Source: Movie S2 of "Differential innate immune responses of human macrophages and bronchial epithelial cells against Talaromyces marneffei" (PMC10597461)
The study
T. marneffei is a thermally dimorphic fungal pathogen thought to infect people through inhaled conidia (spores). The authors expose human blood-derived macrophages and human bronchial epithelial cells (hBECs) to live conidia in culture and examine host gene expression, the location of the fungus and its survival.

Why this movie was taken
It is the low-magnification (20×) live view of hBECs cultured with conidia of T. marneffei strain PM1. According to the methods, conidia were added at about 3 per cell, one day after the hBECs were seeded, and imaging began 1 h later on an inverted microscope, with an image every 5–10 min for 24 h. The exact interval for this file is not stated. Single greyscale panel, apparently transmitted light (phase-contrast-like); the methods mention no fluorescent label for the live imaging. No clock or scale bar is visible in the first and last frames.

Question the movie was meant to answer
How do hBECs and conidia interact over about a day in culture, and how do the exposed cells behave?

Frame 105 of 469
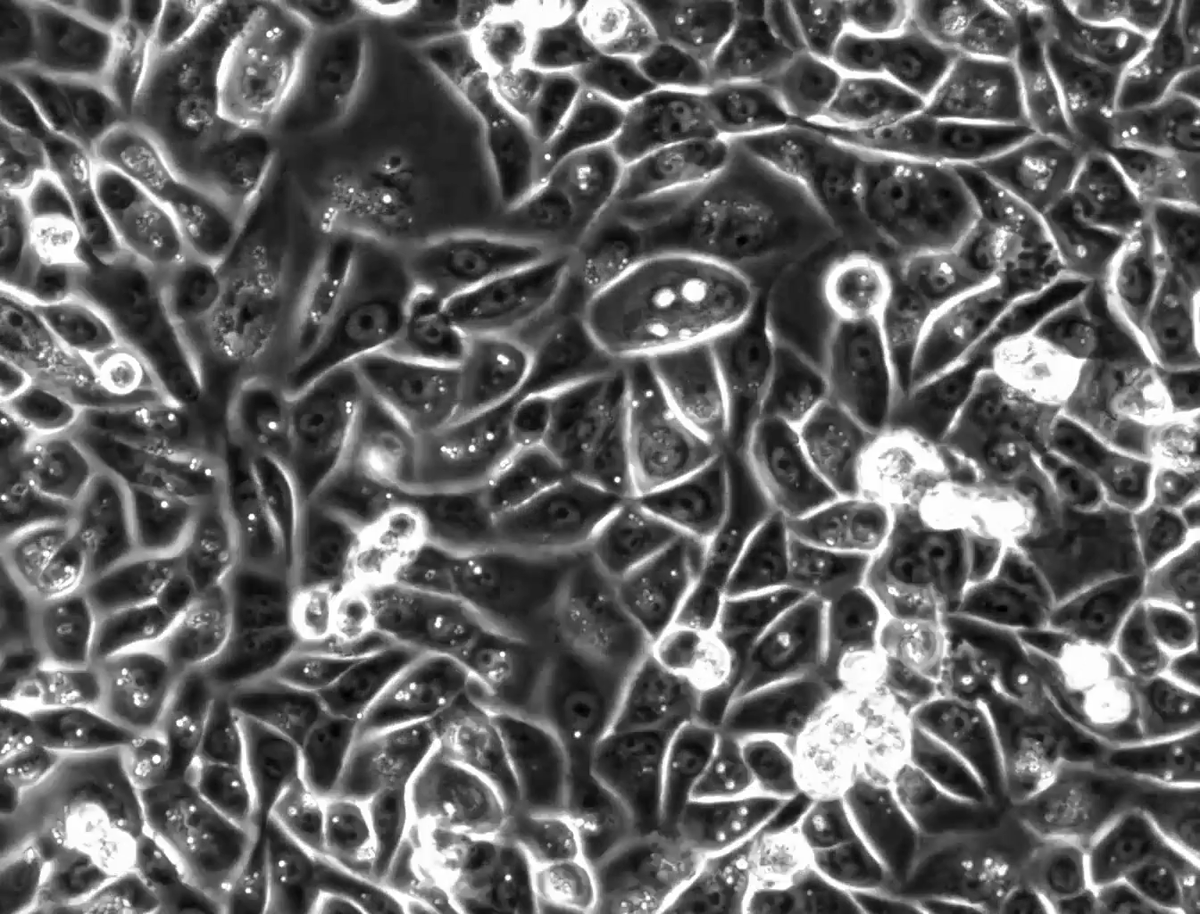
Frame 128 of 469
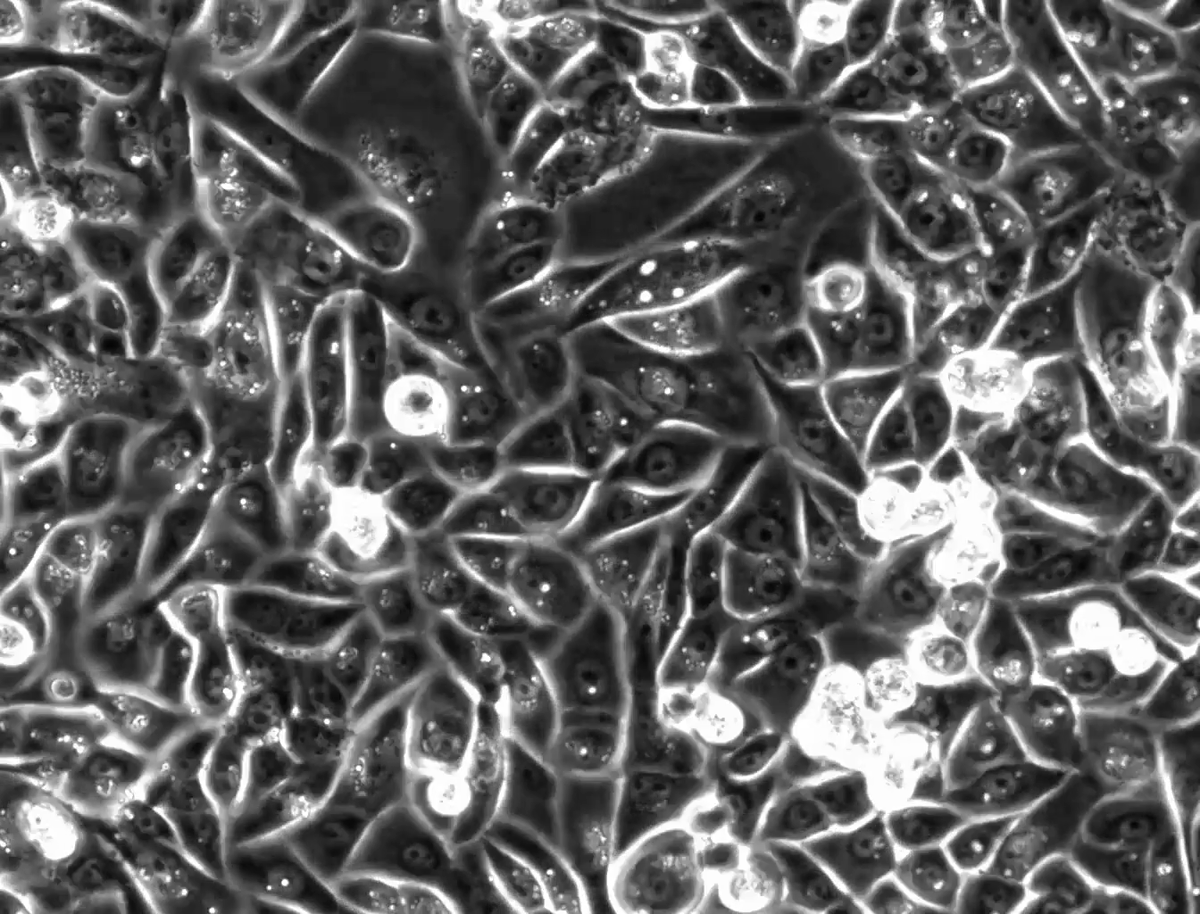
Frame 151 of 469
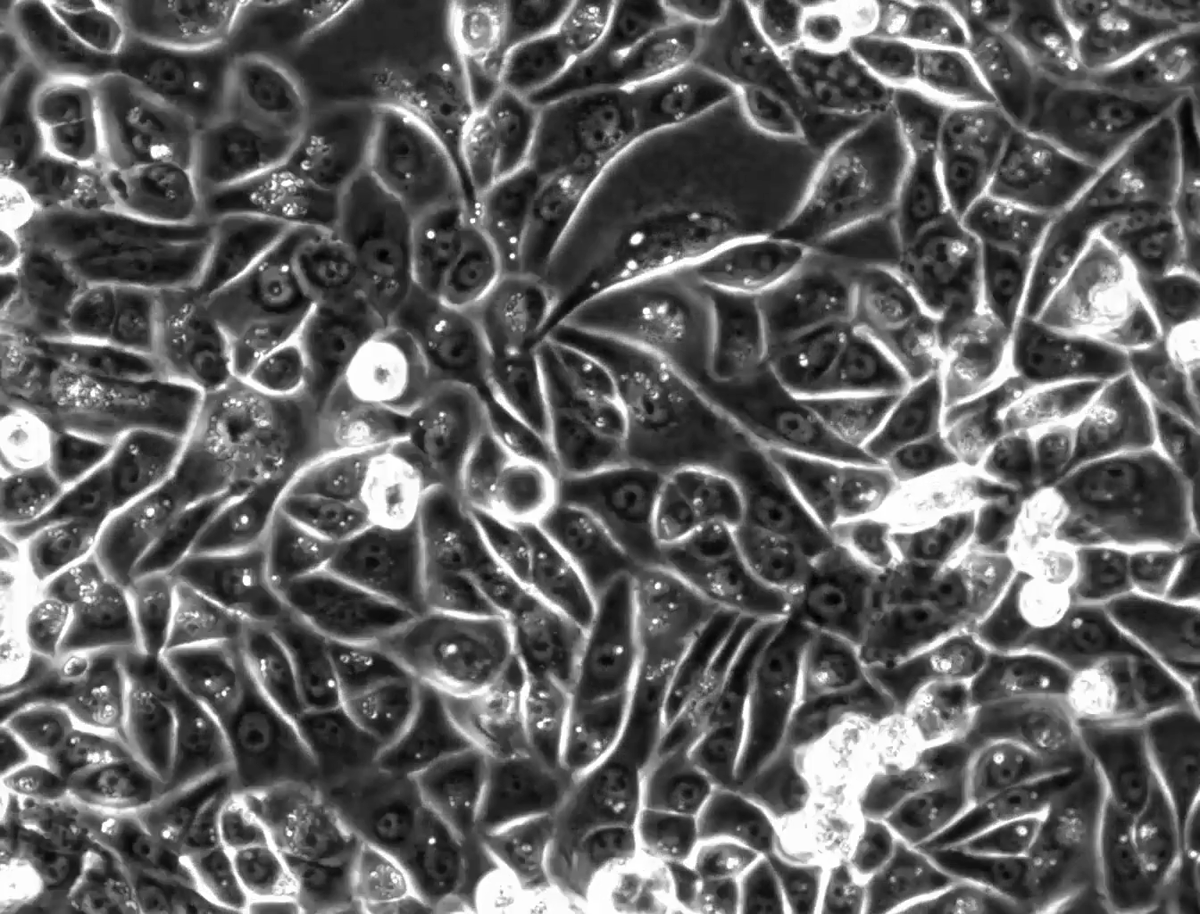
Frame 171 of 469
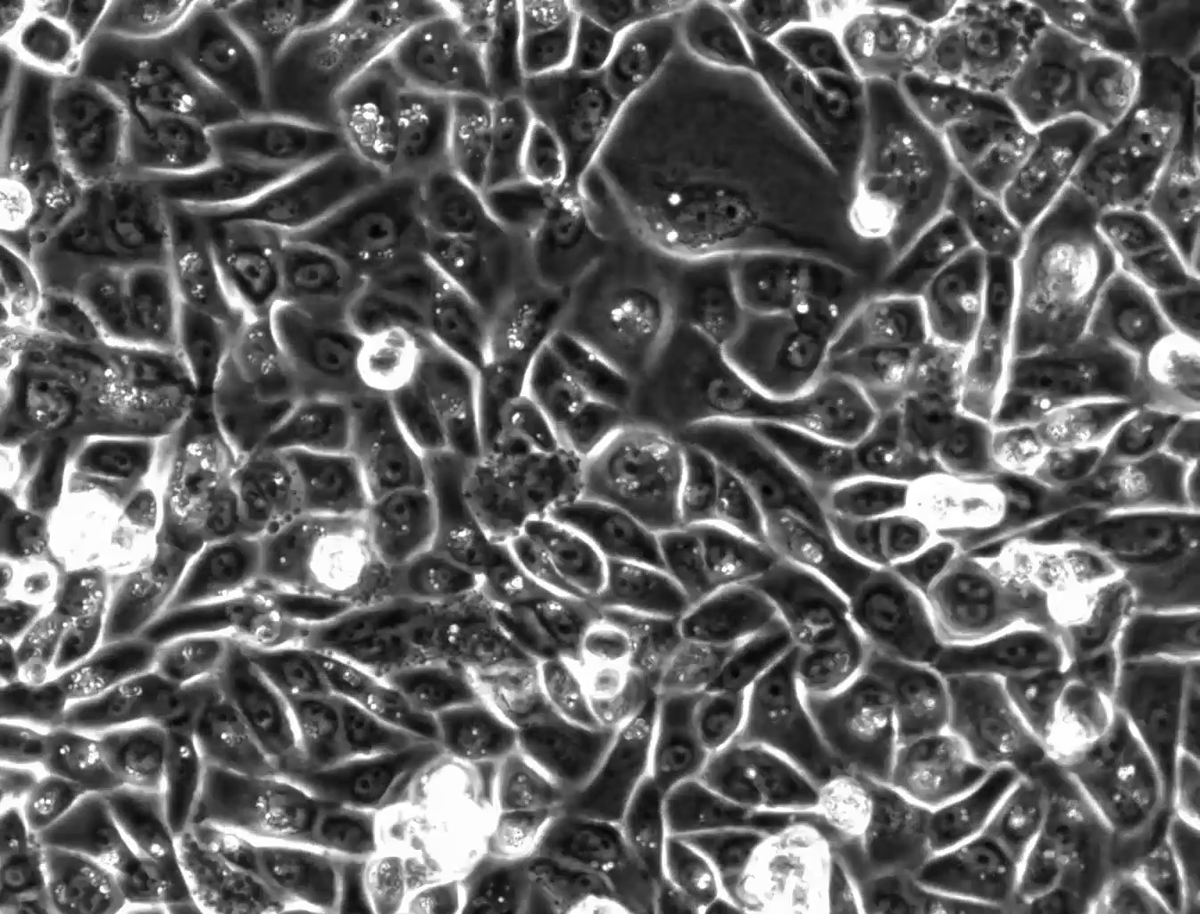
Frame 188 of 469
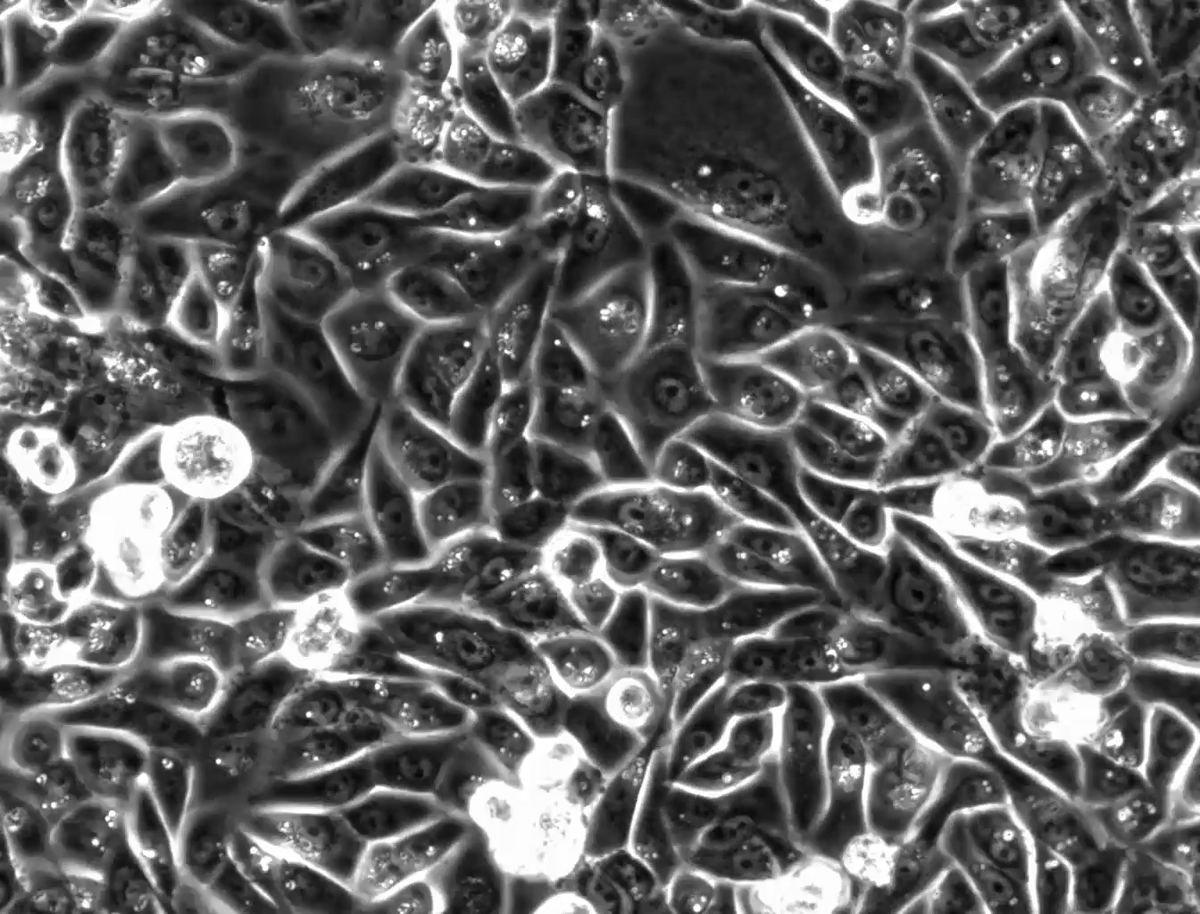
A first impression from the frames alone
Raised cells collapse through a short-lived crowd of phase-dark pockets, then flatten with an intact nucleus. Seen: a cell stands up with a curved bright edge (134), is packed with dark vesicles around a visible nucleus (147), shows fewer (151), and the area is smooth at 161. Elsewhere dark beads line cell borders (about 265 and 345). Inference: phase-dark contents suggest fluid of lower refractive index than cytoplasm. One mechanism the notes only touch on is a fluid blister under or between cells that drains and leaves trapped droplets along contacts, as in hydraulic opening of junctions. Post-mitotic blebbing explains some sites (225-241) but not those without a seen division. Reversibility is well supported, the mechanism is not.

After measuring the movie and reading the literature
Airway cells briefly sprout bubbles, then recover
In a film of human airway cells with fungal spores, some cells suddenly became ringed by small dark beads for some tens of minutes and then looked normal again, most likely harmless membrane blistering (blebbing) rather than fluid draining from beneath them.

Missing tests first. Whether the beads hold cytoplasm or fluid needs a membrane marker or an extracellular dye; whether the fungus matters needs an unexposed film. Neither exists here. The recurrence claim in my first version I could test, and it did not hold up as a general statement.

A cell that becomes covered in small round beads and soon looks normal again is either leaking fluid, filling with vacuoles, or blebbing, that is, pushing out cytoplasm-filled blisters where the membrane lifts off its actin cortex. The first reader favoured fluid. The event is real; that reasoning is not supported.

The film holds 141 distinct images about 10 min apart. At the named site a raised cell with interphase nucleoli loses its bright margin and gains a rim of dark beads in one step (145), keeps them at 148, has few at 151 and none at 155. Local dark-spot density goes 3.9, 6.8, 5.4, 3.8, although a cruder box count is not exceptional. The cell then regains its bright margin and becomes compact; it does not end flattened. The second site is real, with beads at 251-255 and again at 281-288.

Of ten clear sites chosen by eye, eight recover with a visible nucleus, one is ambiguous, one is cut off by the film's end; none shows the central cell dividing in the 50 min before. Over 22 sites, beads returning to the same place 50-100 min away is equivocal: peak density p=0.19, mean density p=0.018 against random positions, and random strips also show beads.

Dark in this kind of phase contrast means dense. In Movie S3 clear round inclusions are lighter than cytoplasm, while a lobed cell has dark lobes. With the rim position, the rearrangement between images and the fully lobed cell at 305-315, this favours blebbing, about 70%, by inference. Remnants of a retracting margin remain a fair rival, and focus can alter the contrast of small objects.

The paper does not report it. Its text, Figs 5 and 6, and Figs S3-S6 show conidial uptake, vesicles and division; Fig 6B has unlabelled granular patches. Reversible blebbing is well known, for example with substance P (PMC3179504) or ATP (PMC4544565). What is left as new is only the setting: no added agonist, crowded bronchial cells, conidia present. Fast imaging with a membrane marker, an uninfected control and ROCK or P2X7 inhibition would decide.

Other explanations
Retraction fibres or contact remnants left as a margin pulls back (about 10%): fits loss of the bright edge and beads along borders; does not fit the lobed cell at 305-315; may coexist with blebbing.
Fluid blister draining through junctions (about 8%): beads do lie on borders; but dark contrast is the wrong sign for water, beads also cover cell bodies, and no dome is seen before the focal event beyond an ordinary bright edge. Dye exclusion not testable.
Intracellular vacuoles or macropinosomes (about 8%): probable fluid vacuoles are light in S3 and beads are mainly peripheral; without depth not excluded.
Post-mitotic blebbing: not the general cause (0 of 10 chosen sites with a visible prior division within 50 min); a few of the 24 strips beside bright aggregates are unresolved.
Lysis/apoptosis: unlikely for the focal cell and the 8 of 10 sites that recover; no death dye.
Focus artefact: unlikely after the first images; neighbours in the same image stay sharp, sharpness index stays about 11.4-14 and sampled shifts are small. Frames 5-11 are visibly at a different focus, so the apparent disappearance of frame-1 beads there is not interpretable.

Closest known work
Nearest opened: PMC3179504 (passages): substance P causes transient blebbing of U373MG cells, gone within minutes, and of HEK293-NK1R cells, lasting hours; Rho/ROCK-dependent. Same: reversible blebbing. Differs: added agonist, other cell types, different time course.
PMC4544565 (passages): ATP-induced reversible membrane changes and blebbing in osteoblasts with no sign of apoptosis; cites earlier P2X7 work.
PMC6200801 (opened for keywords): bronchial cells with A. fumigatus conidia; no match for bleb, phase contrast, time-lapse, live imaging or video.
Search summaries only: PMC4395349 (blebs on cryoprotectant addition), PMC3460167 (ATP blebbing, paxillin), PMC6375057 (conidial uptake via Arp2/3).
Left as new: only the setting, i.e. blebbing-like episodes with no added agonist in a crowded bronchial culture holding conidia. Ten searches of titles and abstracts found no such report, which does not show there is none.

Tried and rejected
1) Dark-spot peak finder: dominated by image borders and nucleoli, discarded. 2) Random-forest texture classifier: used only to nominate sites; partly trained on sites named beforehand; about half of the top 96 false. 3) Time-blocked retraining: called 73% of known false sites positive (93% of true), so its counts, durations and late rise are NOT used. 4) Fixed-box spot count: overlaps random boxes. 5) Recurrence claim of my first version (returning to the same spot 1-2 h later as a general feature): tested against random positions, p=0.19 for peak and 0.018 for mean density; withdrawn as a general claim, because the two measures disagree and a lasting texture difference could give the second. 6) A script gave no output and one crashed; rerun in reduced form. Not measured: clustering around aggregates, cell-to-cell spread, link to conidial load. Scoring of sites was by one unblinded viewer.

